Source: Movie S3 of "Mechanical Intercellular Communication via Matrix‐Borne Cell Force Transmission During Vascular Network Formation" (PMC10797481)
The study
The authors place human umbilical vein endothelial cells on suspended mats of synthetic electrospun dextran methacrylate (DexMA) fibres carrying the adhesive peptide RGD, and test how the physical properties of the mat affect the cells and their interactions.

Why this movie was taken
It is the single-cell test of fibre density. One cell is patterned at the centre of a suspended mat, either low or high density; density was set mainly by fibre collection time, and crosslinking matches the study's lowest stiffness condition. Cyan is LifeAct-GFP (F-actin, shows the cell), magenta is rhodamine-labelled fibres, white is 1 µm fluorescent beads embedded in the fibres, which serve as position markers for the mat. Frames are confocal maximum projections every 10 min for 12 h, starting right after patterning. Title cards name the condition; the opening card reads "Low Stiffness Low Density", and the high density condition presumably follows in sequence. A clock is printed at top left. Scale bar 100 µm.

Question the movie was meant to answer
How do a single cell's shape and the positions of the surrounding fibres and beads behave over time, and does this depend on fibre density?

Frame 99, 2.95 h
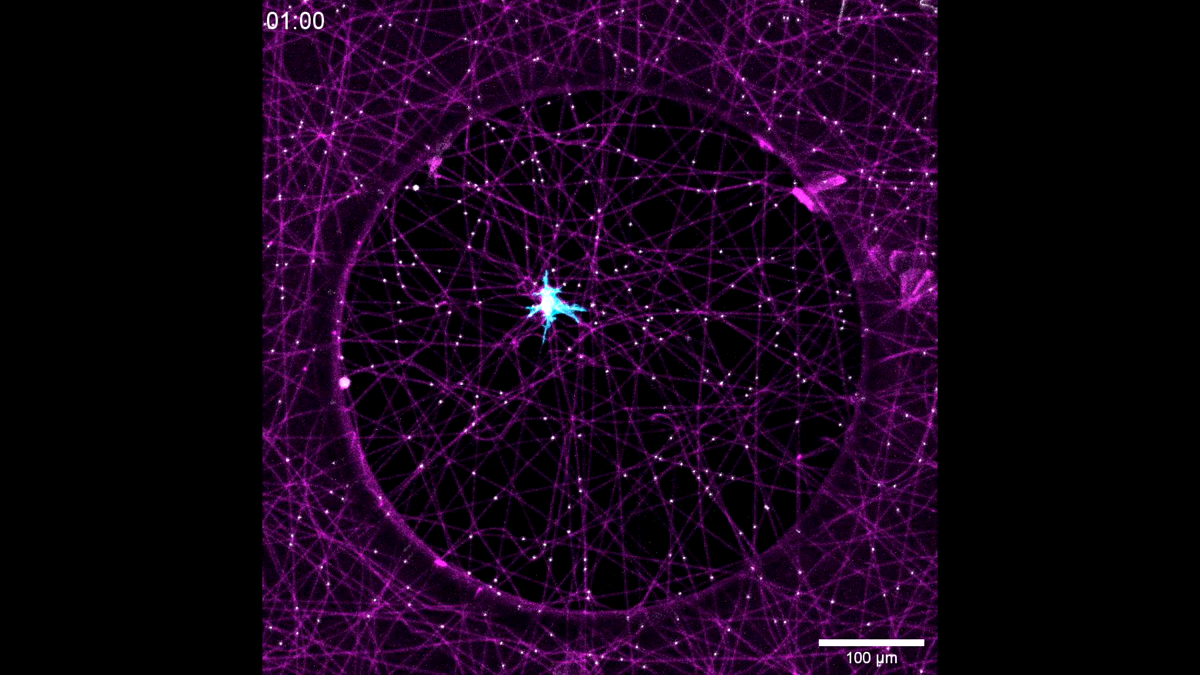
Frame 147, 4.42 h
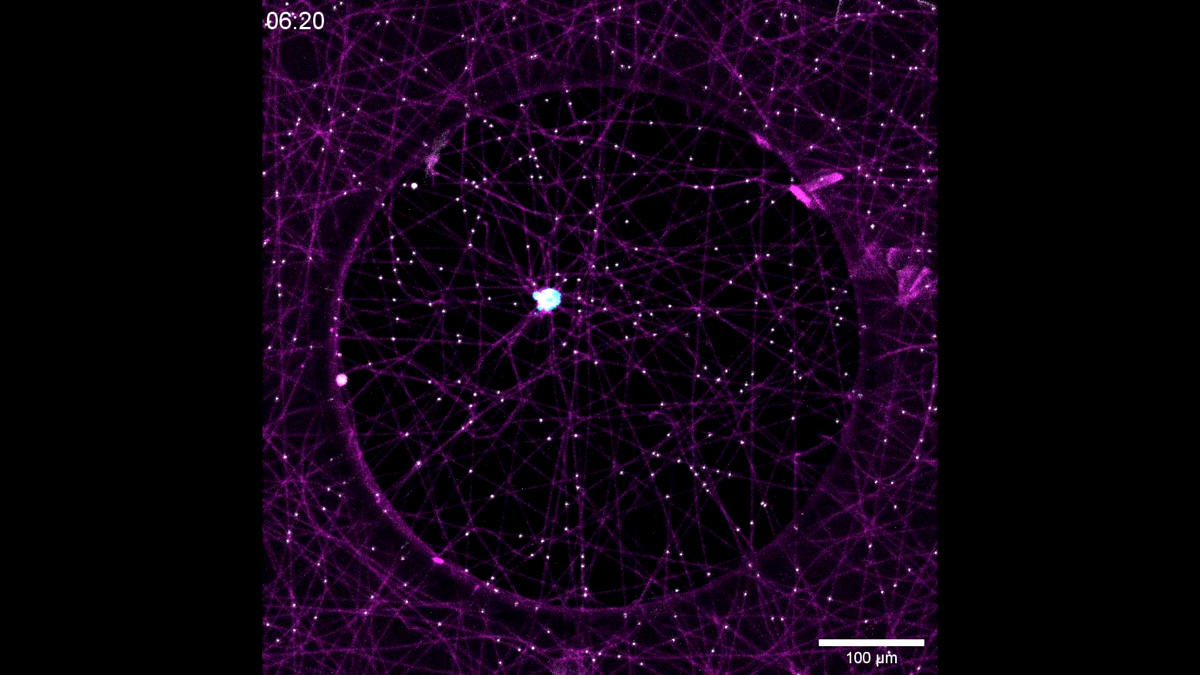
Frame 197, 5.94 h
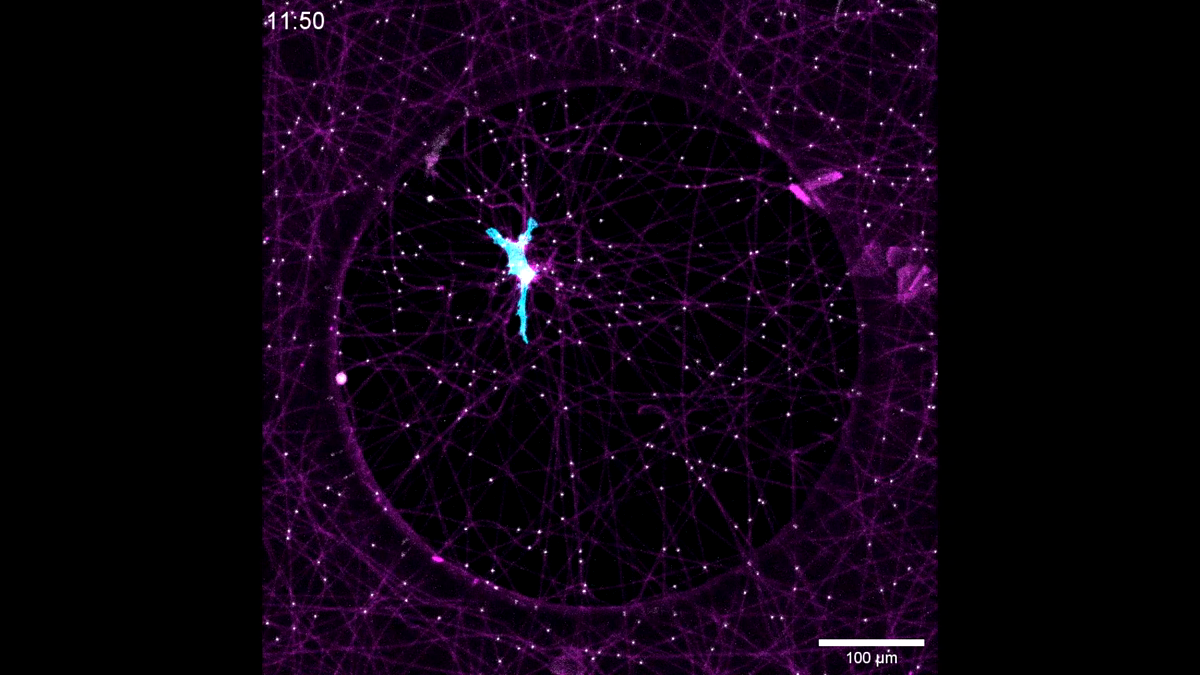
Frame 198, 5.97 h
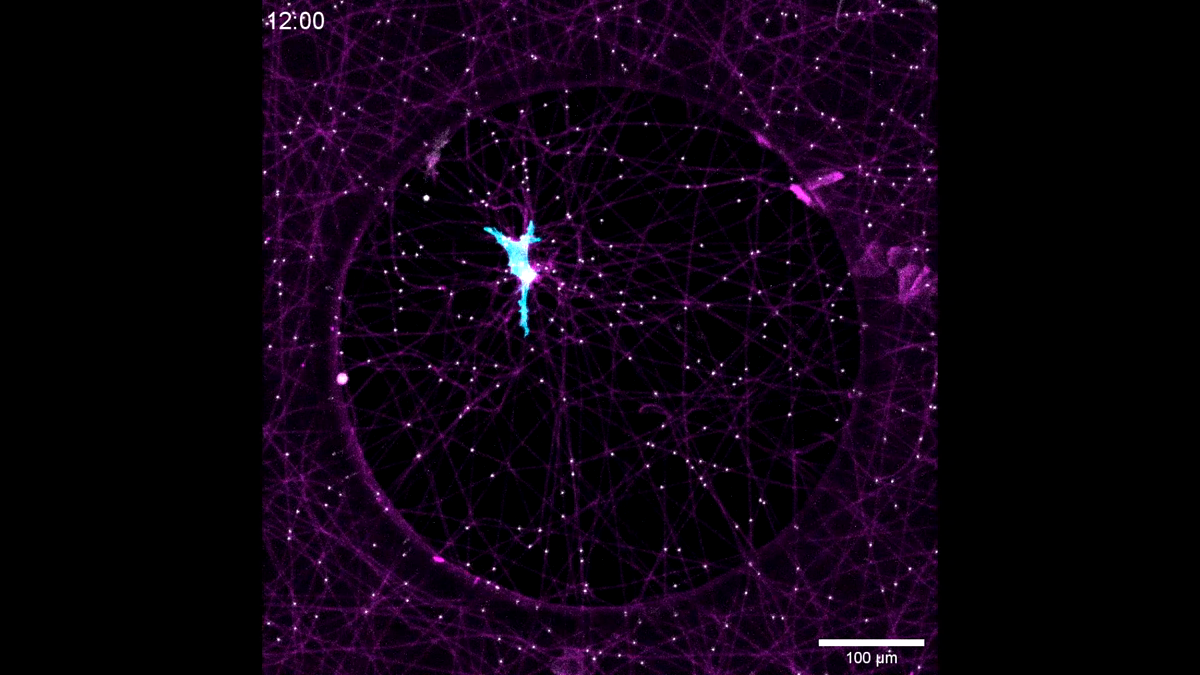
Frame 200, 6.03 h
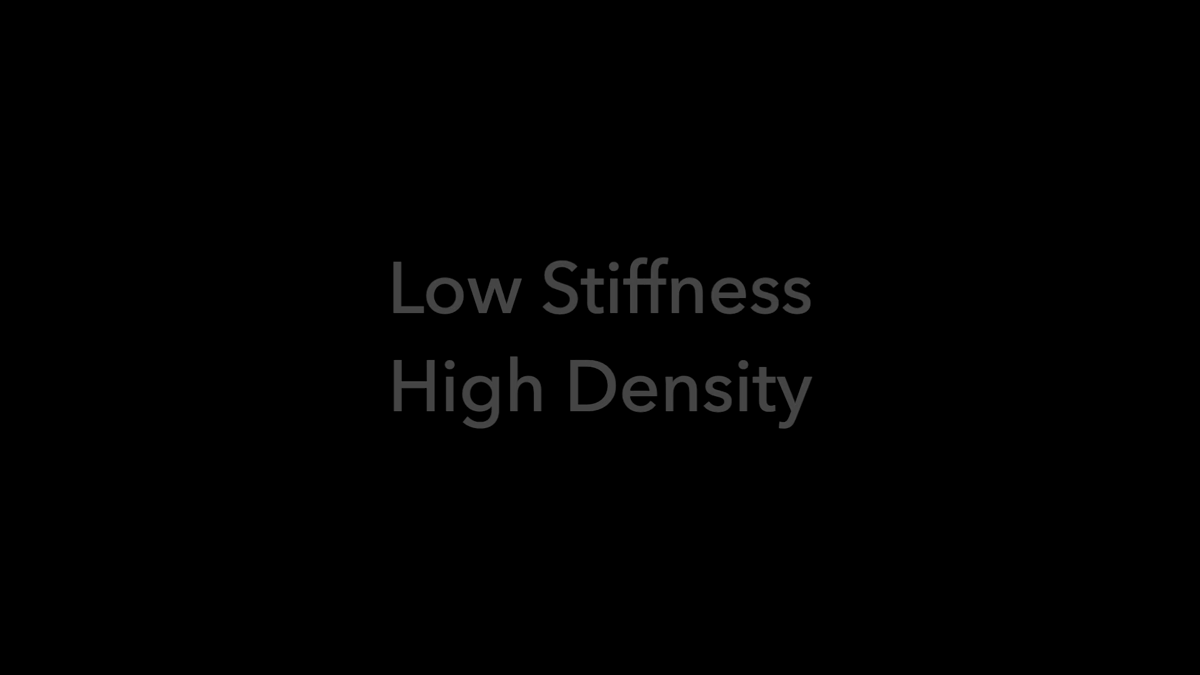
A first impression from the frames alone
A cell rounded for hours on gathered sparse fibres respreads and then recruits more strongly than before. The frames show a blebbing ball about 30 µm across from 03:50 to 07:50, brief arms at 08:00, lasting arms from 08:30, then bead convergence rising from about 7 to about 28 µm. Beads stay still until after the arms return, so protrusion precedes traction. Established: adhesion maturation needs ligand and resistance. Inference: the first failed spreading may condition the mat by packing fibres into a denser local foothold that later supports spreading, a form of matrix memory. A slow change within the cell is the main alternative.

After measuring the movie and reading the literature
Cell on soft fibres rounds, then respreads
On a soft, sparse fibre mat one blood-vessel lining cell spread, sat as a round ball for about four hours, then put out arms again and drew the fibres in further; the source paper already describes such a long unspread phase with late spreading and pulling on soft mats, and whether the first pull prepared the mat is untested.

What is untested comes first: nothing here separates a change in the mat from a change in the cell. No cell was swapped, no fibre cut, no adhesion imaged, and the gathered patch under the cell could not be measured.

The behaviour itself is there. On the soft, sparse mat one endothelial cell shows arms in the first hours, a short rounding at 01:40-02:00, then a blebbing ball from 03:50 to 07:50, about 30 x 24 um. Arms flash out at 08:00, collapse, and return for good at 08:30. Beads 40-130 um away had been drawn in 8.8 um. They relaxed to 5.7 um during the first two hours of rounding, then held still at noise level, and after the arms returned converged to about 25 um. All 19 evaluable beads of 25 moved farther in the second bout, but the first is underestimated, since fibres were already bunched at 00:00, and the second is partly cell movement. Arms lead the pull by a single 10 min frame.

A long round phase appears in 6 of 6 soft-mat cells in Movies 2-5, and the full spread-round-respread cycle in 3 of 6. None of 6 stiffer-mat cells shows it, though these were sampled in few frames. In both cells I tracked, beads were nearly still for most of the ball phase, which sits oddly with the paper's phrase that unspread cells actively recruit fibres; recruitment directly beneath the cell could have been missed.

Matrix memory remains possible. The mat stays gathered, and the same laboratory has already argued that recruited fibres raise local ligand and spreading, with deformation that survives lysis. Against it as the trigger, bead positions do not change for two hours before respreading. Movie 2's cell extends away from its patch, and its inward shift was no larger the second time, although that figure is biased low because the cell moved. The Movie 4 right cell is ambiguous, since fibre signal lies on it from the start.

The source paper already states that cells on deformable mats generally remain unspread for four hours, then spread as deformation rises, and plots this for more than 20 cells in Fig 2G,H at intermediate density. Fig S7, this experiment, shows a closely similar cell without a time course. What remains is modest: individual cells hidden in that mean may spread, round up, partly release the mat and try again. Seeding a naive cell on a gathered patch would decide the memory question.

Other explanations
1. Matrix memory (the reader's): gathered fibres form a denser foothold that permits respreading. FOR: about two thirds of the inward shift persists for hours with beads at noise; the mechanism of recruitment raising ligand and spreading is already published by this laboratory, as stated in PMC6327038. AGAINST: bead positions at 40-130 um do not change from about 06:00 to 08:30, so nothing measured in the mat times respreading (the patch itself unmeasured); Movie 2's cell extends away from its patch and its inward shift was 8-9 um in both bouts, though that cell moved about 90 px and the fixed centre underestimates its second pull, so this is weak evidence. The Movie 4 right cell is round from 00:00 and recruits massively later (by eye), but fibre signal already lies on it at 00:00, so this too is weak. About 35% as a contributor, 10% as sole trigger.
2. Slow change in the cell (recovery from detachment and stamping, integrin or fibronectin deposition, contractility). FOR: late onset at roughly 5-8.5 h in soft cells with different histories; EC fibronectin on DexMA nodes is reported. AGAINST: stiffer-mat cells spread early, so it must act with compliance. No direct test. About 45%.
3. Shared timed disturbance (medium, temperature, light). FOR: round phases overlap on the clock in Movies 2 and 3. AGAINST: starts and ends differ (02:30-07:30, 03:50-08:30, about 02:00-05:00). Session dates unknown. About 8%.
4. Mitotic rounding: 4 h and no division seen. Below 3%.
5. Drift, focus or tracking artefact: outside beads steady to about 0.5 um and all six sectors converge (2-7 beads each). Below 2%.
Rivals 1 and 2 can act together; the figures are not exclusive.

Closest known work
Nearest, opened: PMC10797481 (source). Same: hours unspread on soft mats, then coupled spreading and displacement. Differs: group means at intermediate density, no single-cell rounding episode.
Nearest for mechanism, opened: PMC6327038 (same laboratory and material). Same: fibre recruitment in the first 4 h, deformation persisting after lysis, EC fibronectin on dense nodes, and the statement that earlier work found recruitment raises ligand near the cell and promotes spreading and adhesion. Differs: networks, not one cell rounding and respreading. Its ref 25 was not opened.
What is left as new: only the individual cycle with partial relaxation and still beads while round (full cycle 3 of 6 soft cells; still beads 2 of 2 measured).
Not opened, leads only: PMC10724447 (cyclic RGD attachment alters later actin kinetics, a memory in the cell), PMC6369430 (spreading onset kinetics), PMC5635002 (irreversible collagen remodelling by traction).

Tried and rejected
First bead script crashed, rewritten. First Movie 2 run counted near-duplicates as time points; redone. High density bead measurement printed nothing, so that control is by eye plus the authors' Fig S7. Movie 4 and 5 beads were not tracked; those cells are described by eye. Correlation between a bead's first and second convergence was weak (r=0.34, about 19 beads) and confounded by distance, so it is not used. My first draft said the Movie 2 cell pulls no harder; narrowed, because the reference centre was fixed while the cell moved. My first draft also used the Movie 4 right cell as a case without earlier gathering; narrowed, because fibre signal lies on it at the start.

